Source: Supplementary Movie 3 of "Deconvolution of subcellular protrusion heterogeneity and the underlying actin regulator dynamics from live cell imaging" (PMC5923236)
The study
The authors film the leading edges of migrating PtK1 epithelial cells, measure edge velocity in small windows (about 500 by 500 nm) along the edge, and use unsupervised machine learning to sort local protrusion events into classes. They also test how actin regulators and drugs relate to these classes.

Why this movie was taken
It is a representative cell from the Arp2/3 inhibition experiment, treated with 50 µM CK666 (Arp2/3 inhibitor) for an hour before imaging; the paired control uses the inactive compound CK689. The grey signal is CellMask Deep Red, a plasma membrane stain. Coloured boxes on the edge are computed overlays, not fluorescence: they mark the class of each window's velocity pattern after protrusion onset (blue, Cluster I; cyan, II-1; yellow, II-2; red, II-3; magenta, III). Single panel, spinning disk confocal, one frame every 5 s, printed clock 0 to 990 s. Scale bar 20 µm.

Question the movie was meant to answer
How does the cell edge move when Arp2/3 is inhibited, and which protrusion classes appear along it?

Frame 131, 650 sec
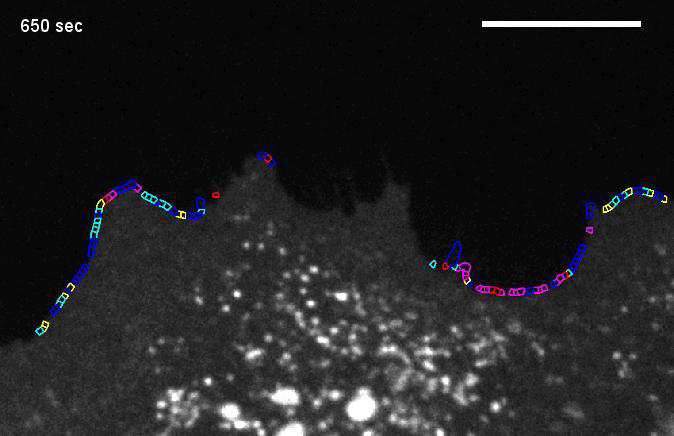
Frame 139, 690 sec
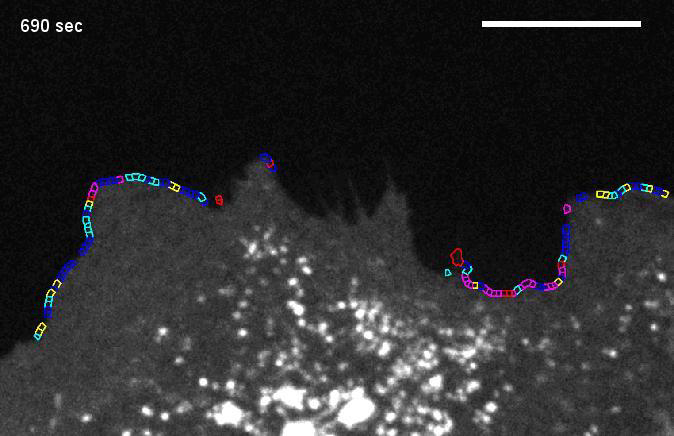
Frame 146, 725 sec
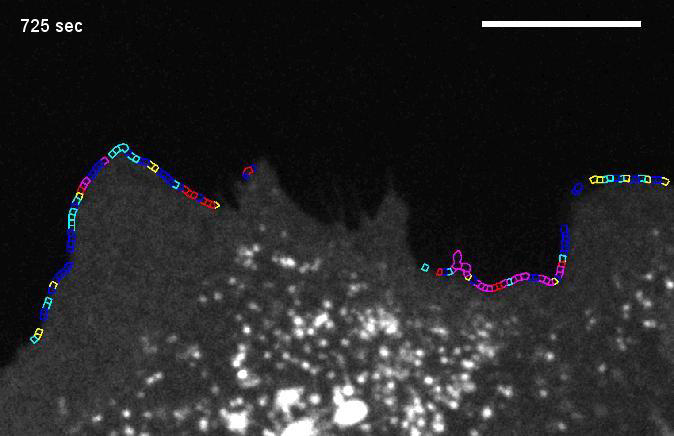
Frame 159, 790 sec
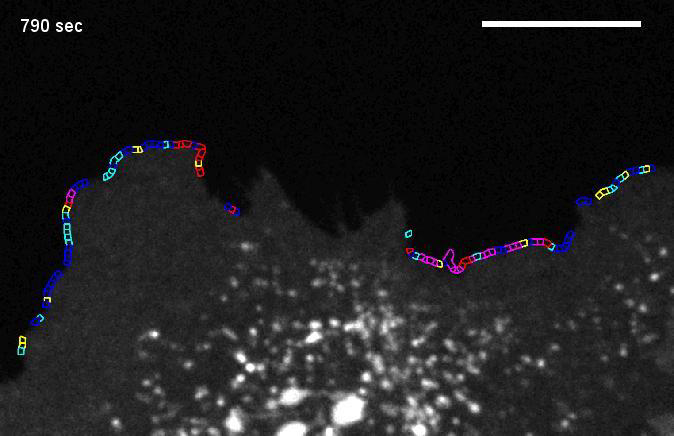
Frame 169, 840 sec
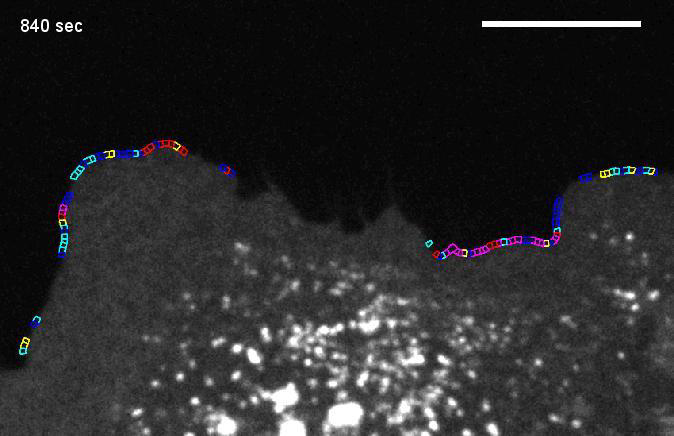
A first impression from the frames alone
Class labels are roughly ordered along the direction in which the protrusion travels sideways. Seen: around frames 146-153, labels along the front run approximately II-1 near the crest, then I and II-2, then a chain of II-3 on the slope. The protrusion then moves in that direction, and the II-3 stretch becomes the steep advancing face by frame 159. Background: II-1 to II-3 are separate velocity-pattern classes. Inference: some of these classes may be phases of one laterally travelling disturbance sampled at successive positions, rather than distinct molecular modes. The order is imperfect, with Cluster I interspersed.

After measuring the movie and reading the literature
Edge-motion labels only loosely follow a moving bulge
On one sideways-moving bulge of one drug-treated cell the computed motion labels run roughly in order, but the order is weak and none of five other cells shows it, and although bursts of movement cross label boundaries on this bulge, one travelling wave does not explain the labels.

A bulge on the left of this CK666-treated cell moves sideways toward the central lobe. On its slope the coloured boxes read, from crest to notch, roughly II-1, II-2, II-3. The order is loose: another II-1 run sits between yellow and red, and Cluster I fills most gaps. As eight runs the order gives rho 0.76, one-sided P 0.025; counting the mainly red stretch once, P is 0.15. The slope was chosen because it looked ordered, and 0 of 28 labelled stretches in six movies reach P<0.05. Onset does not rise reliably along the slope (P 0.12).

A label is not a momentary phase. The authors align each window at its own onset and compare autocorrelations over 51 frames, and the label stays with the window. An unchanged wave passing along the edge would give every window the same class.

What is seen is lateral coupling on this one slope. Eight of eight neighbouring bands, all of different class, share their bursts in clock time (r 0.74-0.98, the closest partly through smoothing). Over 4-5 um, bands labelled I and II-1 match the II-3 band at a two-frame lag (r 0.92-0.94), and a burst reaches the red stretch about 60 s after the crest.

A single travelling wave still fails. One of 12 pairs at least 7 um apart beats a time-shifted null, the yellow band does not match the crest band (0.03), one burst is nearly simultaneous across several bands and another stops midway. Patches with staggered starts fit better; that is inference.

Several measurements limit this. Where onsets are nearly equal, same-class neighbours are more alike than mixed ones, so class is not empty. The loss of similarity after onset alignment also occurs within classes, so it is no proof that alignment creates the classes. Two of the eight band pairs agree as well or better when aligned at onset. My rebuilt classifier failed its control, so the decisive test could not be run. Molecular cause is untested, because only membrane is imaged.

The paper plots same-class clustering (Fig. 2i) and overlapping classes (Supp. Fig. 6b); none of the CK666 figures I opened shows position along the edge. Sideways-travelling bulges are known (PMC3914813, opened). What remains is a small case: on one slope, bursts cross the borders of published classes.

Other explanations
1. One travelling waveform, classes as its phases (first reader), about 10%. For: the front bands match with 2-3 frame lags (B7, C8, B9 to R10, r 0.82-0.94), and most far pairs between the rear (C2-C4) and front (B7-R10) give consistent best lags of 8-12 frames. Against: of 12 band pairs 7 um or more apart, 1 beats the 95% level of a time-shifted null (0.73 against 0.715); Y6-C2 reaches 0.03; 22 of 36 onset-registered correlations are negative; a burst near frame 134 is almost simultaneous in C4-B7, and one at 165 in B3-Y6 is absent from B7-R10. By the authors' method (alignment to each onset, autocorrelation distance) a pure time shift gives one class, not several.
2. Distinct modes for the II classes, about 10%. For: at nearly equal onset, same-class pairs are more alike. Against: no class order elsewhere; class does not predict similarity beyond distance on this slope. Mechanism untestable here.
3. Chance and selection with no lateral coupling, about 10%. For: P 0.15 with red merged, 0 of 28 stretches. Against: lagged bursts across borders.
4. Overlay or tracking artefact, about 5%. Stray boxes exist off the edge, but run order is stable over frames 143-165.
Remainder (about 5%): mixtures of these. Also, because 51 frames are needed, only onsets up to about frame 148-149 can be labelled, so II-3 is among the last eligible windows.

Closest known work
PMC3914813 (opened by keyword), nearest for the motion: cites lateral waves round spreading cells and, from Machacek and Danuser, bulges that split and travel sideways along a lamellipodium ('V-state'), and models travelling protrusions as excitable. Same: a sideways-moving protrusion. Differs: no protrusion classes. PMC5923236 (source, opened): same classes and same-class clustering; no between-class order or lag. PMC11538677 (opened by keyword): later method from the same line of work, splits the fluctuating class; no class order along the edge in the passages returned. PMC3305346 and PMC7380942 (abstracts only): Dictyostelium curvature waves and Rho GTPase waves. What is left as new: on one slope, velocity bursts cross the borders of these published classes with a short lag.

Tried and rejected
My first version claimed that shared clock-time motion with low registered correlation holds in five movies (main 0.73 against 0.19). Withdrawn as evidence: it was not matched for onset. After matching, same-class pairs with onsets 13+ frames apart also fall when registered (main 0.51 to 0.17, other4 0.41 to -0.08, other5 0.21 to 0.00, other6 0.40 to 0.10). Even before matching, pairs of two unlike II classes at 1.5 um showed little drop in three movies (main 0.66 to 0.51, n=6; other4 0.73 to 0.64, n=6; other6 0.18 to 0.13, n=2). In other5 and other6 mixed-class clock correlations are low (0.16-0.44). These pair data hold only 3 II-3 windows in the main movie, none late enough to be on this slope.
Tracking: uniform windows drifted or slid in the notch; ridge fits from checks are not used. Replaced by ordered bands, whose onsets are noisy; band B11 and later are contaminated or sparse and excluded. Movie 1 colours are partly misread as Cluster I; by eye it shows I, III, II-1, II-2, II-3 on one lobe, which supports the first reader, but the test there gives P 0.12-0.30.

